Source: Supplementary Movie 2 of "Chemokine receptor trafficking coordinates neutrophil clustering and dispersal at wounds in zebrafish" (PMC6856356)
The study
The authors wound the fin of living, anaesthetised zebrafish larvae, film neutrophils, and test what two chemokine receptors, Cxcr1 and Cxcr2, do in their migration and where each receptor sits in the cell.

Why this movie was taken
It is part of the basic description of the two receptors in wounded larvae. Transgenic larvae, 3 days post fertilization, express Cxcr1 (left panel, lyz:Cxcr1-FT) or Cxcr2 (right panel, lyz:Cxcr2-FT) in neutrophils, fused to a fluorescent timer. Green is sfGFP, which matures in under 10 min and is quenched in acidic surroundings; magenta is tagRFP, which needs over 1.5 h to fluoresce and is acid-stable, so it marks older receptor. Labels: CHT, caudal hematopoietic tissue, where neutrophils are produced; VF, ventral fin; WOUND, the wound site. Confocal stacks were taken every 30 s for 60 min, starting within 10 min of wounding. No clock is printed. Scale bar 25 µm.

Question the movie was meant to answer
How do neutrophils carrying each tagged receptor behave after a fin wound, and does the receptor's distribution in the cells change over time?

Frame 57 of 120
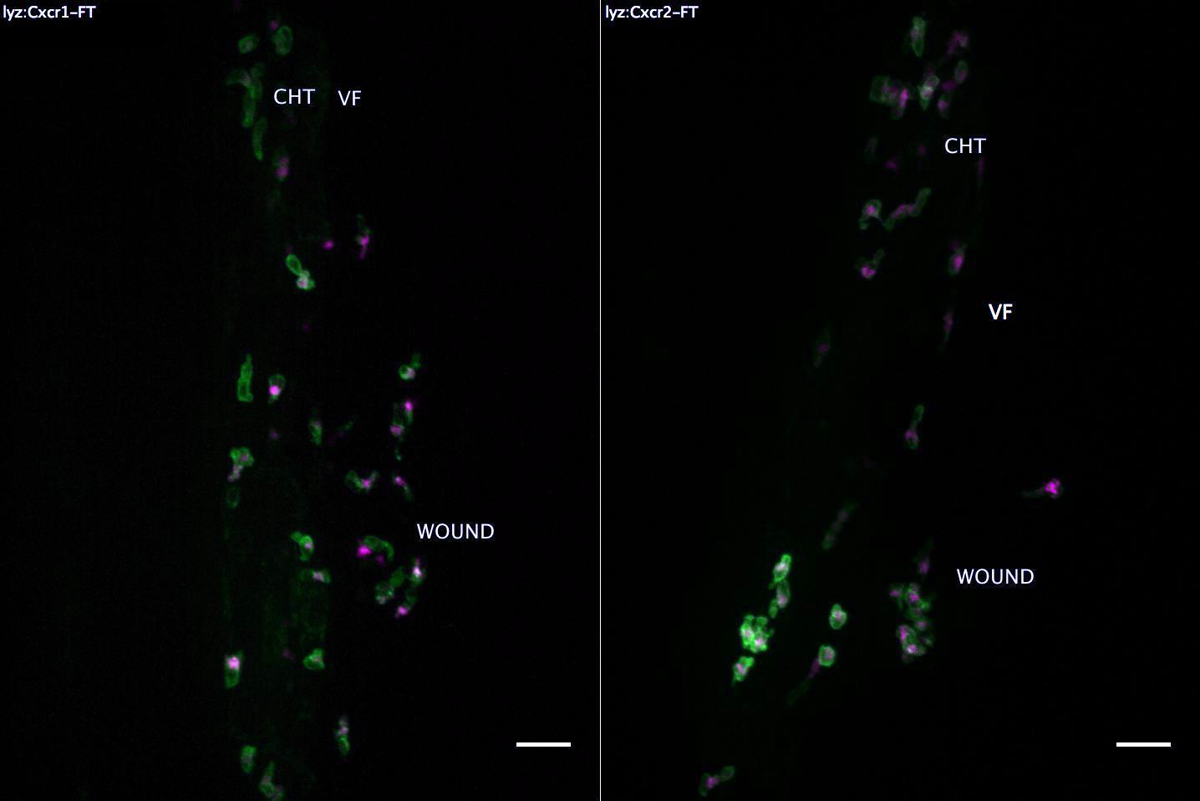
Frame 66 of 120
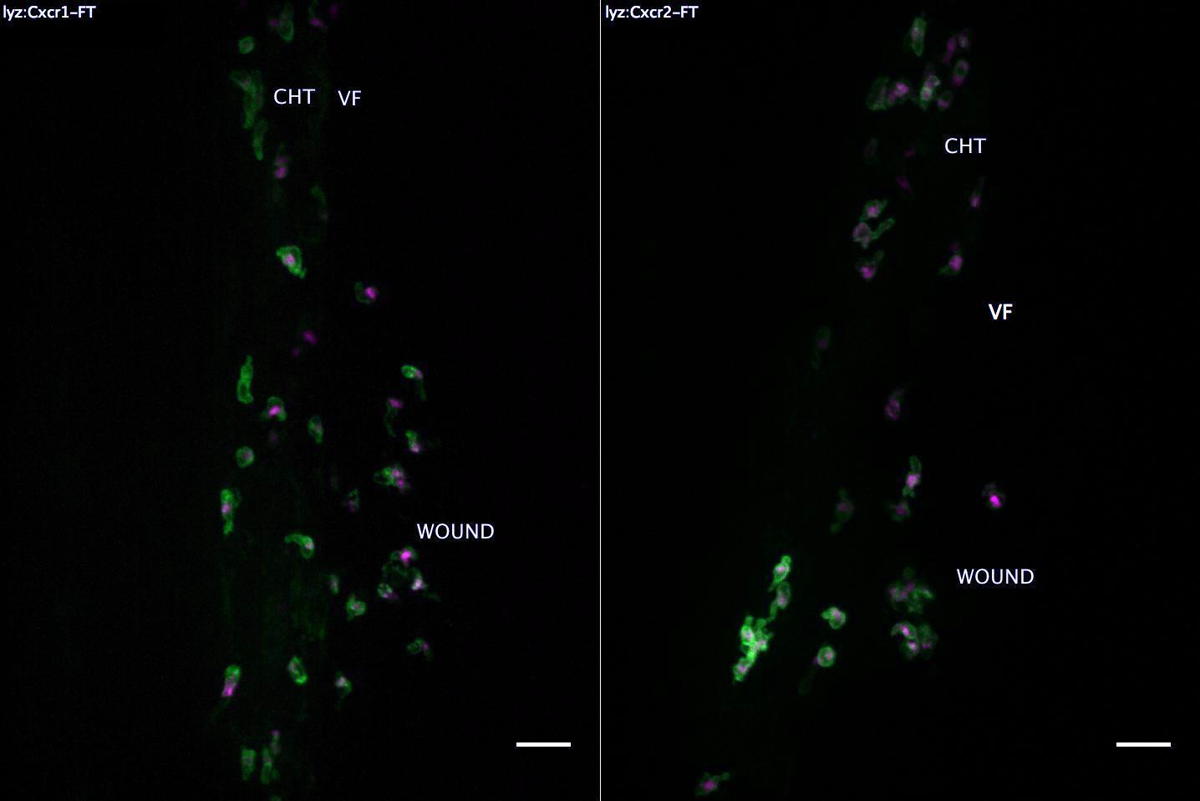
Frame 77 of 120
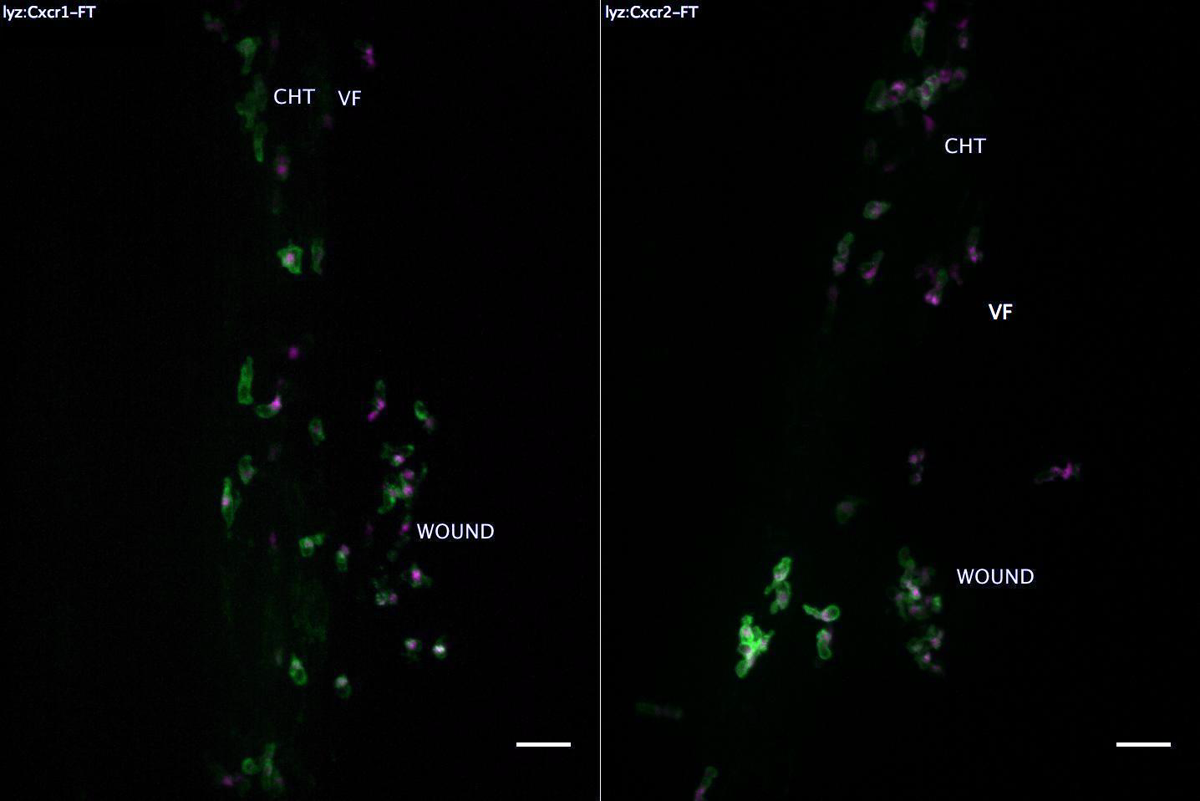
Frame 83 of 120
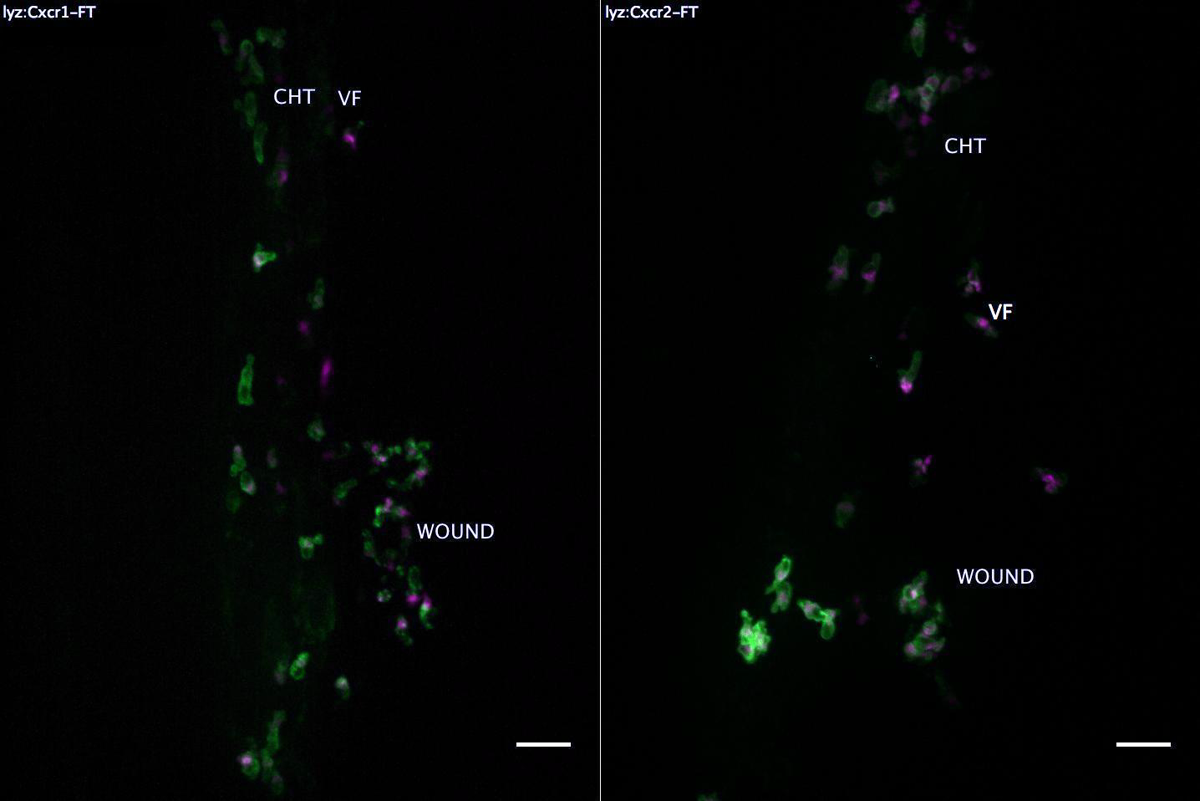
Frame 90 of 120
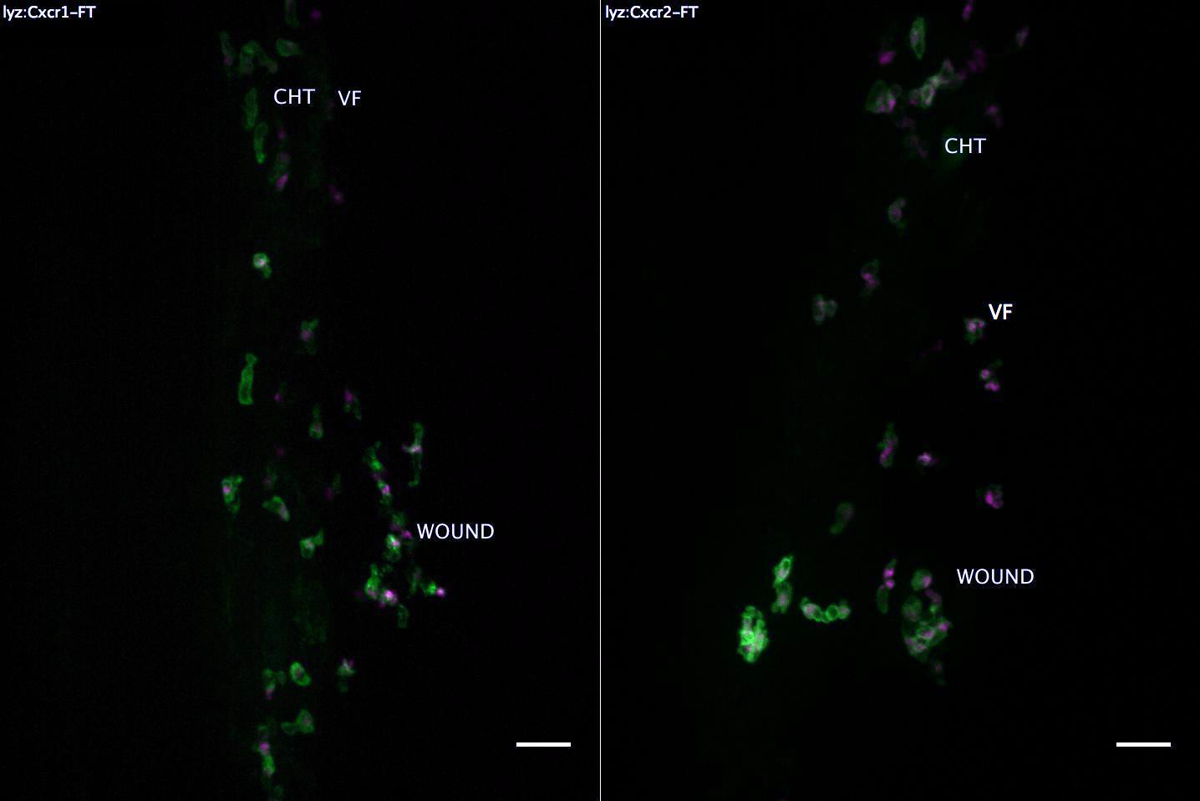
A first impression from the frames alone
The long-distance Cxcr2-FT traveller appears to shuttle between two repeated turning zones. Frames: after a long run to the wound's level, the probable same cell is at an inner position around frames 48-52, an outer one at 57-58, inner at 65-69, outer at 75-82 and inner again at 89-92. The stretch is about 25-30 µm and the turning zones nearly coincide. Pauses occur at both ends. My notes treated these as unrelated reversals. Inference: cyclic receptor desensitisation and recovery, two competing cues, or confinement between physical boundaries such as the wound margin and tissue folds. It is one cell and only about two cycles, so wandering remains possible.

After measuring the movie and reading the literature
Neutrophil paces a stretch beside the wound
One immune cell near a fish fin wound walked back and forth over nearly the same 30-micrometre stretch, probably along the edge of the cut, and then walked off past its earlier turning point; why it turned where it did is not known.

What could not be tested comes first. The movie has no transmitted light, so the wound margin is inferred; no attractant was imaged; and there is one cell in one larva.

The first reader saw a Cxcr2-FT neutrophil apparently shuttle between two turning zones. That observation is real. The cell stands alone in the fin and can be followed frame by frame through the claimed window. It arrives from far up the fin, pauses, runs outward about 30 µm, returns, runs out 35 µm, returns, and runs out a third time. Inner turns at frames 52, 65 and 91 lie within 2.2 µm of one another; outer turns at 58, 77 and 101 within 5.7 µm. It moves at about 6 µm/min at the ends and 13 between. The intervals are uneven. The pattern then dissolves: the next return stops short and the cell leaves past its old outer limit.

Five turns are unremarkable for a free persistent walker with this cell's step variance (4-22% of runs). Turns bunched this closely are rare (0.02-0.24%), and less rare between end walls 33-40 µm apart (4-34%), though I set those walls from the data. The cell was noticed first and tested afterwards. Automated tracking gave 1 of 60 track segments with three reversals, and it was this cell.

Adding all frames together shows a sloping limit to where cells go, and the shuttle runs along it. The match with other cells holds in the middle of the path but not at either end. The authors' wound outlines in Movie 8 have a similar form. I infer guidance along the wound margin. This accounts for the narrow path but not for the repeated ends: a free walk along an edge would rarely cluster so tightly, and fixed end walls are contradicted because another cell crosses the inner site and the target later passes the outer one. The ends may be soft limits, cues or chance.

Receptor cycling gains no support, since neither sfGFP/tagRFP nor signal unevenness follows position, though the measure is coarse. No equally clear case was found in 0 of 4 other movies, and a weaker one occurs in a Cxcr2 knockout.

The source paper already describes bidirectional, exploratory motion through Cxcr2 and plots population traffic, not repeated turning. Neutrophil oscillation between opposing attractants is known in vitro. This is one clean example of a known kind of behaviour, of modest interest. A transmitted-light overlay and many margin tracks would decide whether turning zones are a property of the tissue.

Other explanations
(a) Two competing cues setting the turning zones (about 18%): for, defined end zones, pauses, and oscillation in opposing IL-8/LTB4 gradients in vitro (PMC3897492). No cue was imaged; leaving past the outer zone is not predicted in its simplest form.
(b) Free persistent walk, chance retracing (about 17%): five turns are within expectation (4-22%), but the clustering is 0.02-0.24% of runs; selection after the fact among tens of tracks raises this by an unknown amount.
(c) Cyclic Cxcr2 desensitisation and recovery (about 8%): against, for frames 48-97 sfGFP/tagRFP did not follow position (rho -0.11, p 0.45) nor did the intensity-variation measure (rho 0.13, p 0.37), and a Cxcr2-KO cell also makes small reversals near the margin. The channel is weak and p ignores autocorrelation; signalling cycles without internalisation are not excluded. The paper infers intermittent Cxcr2 signalling behind bidirectional motion in populations.
(d) Identity swap, drift or splicing (about 2%): against, neighbours distant, no frame jump, other cells do not move in step.
Remaining about 5%: something not listed.

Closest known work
PMC6856356 (source; opened): same movie, bidirectional exploratory motion around the wound as population statistics; no repeated shuttle on one segment.
PMC3897492 (Byrne 2014; opened at passages): nearest known behaviour, primary neutrophils moving back and forth in opposing IL-8/LTB4 gradients, where adaptation alone cannot explain it; in a microfluidic channel with imposed gradients, not in a wound.
Not opened, abstracts only: PMC3413999 (directed versus random reverse migration in zebrafish), PMC8595366 (HL60 reversal in channels), PMC6422936 (decision-making between gradients).
Searches for margin patrolling returned no match in titles or abstracts. What is left as new: one in vivo example with repeated turning zones.

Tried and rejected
Receptor cycling with position: no correlation. Fixed walls at both ends: contradicted. Strict periodicity: half-cycles 3-7 min. Margin guidance as a full explanation of the turns: not enough, since a free walk along an edge rarely clusters. Fin outline from background fluorescence: no clear edge beyond the cell envelope. First null required three outer turns at a threshold where only two were found, and was redone. Kymographs of Movie 8 WT and Cxcr2 KO margins: some zigzag, none as clean by eye. First tracking script ran out of memory.

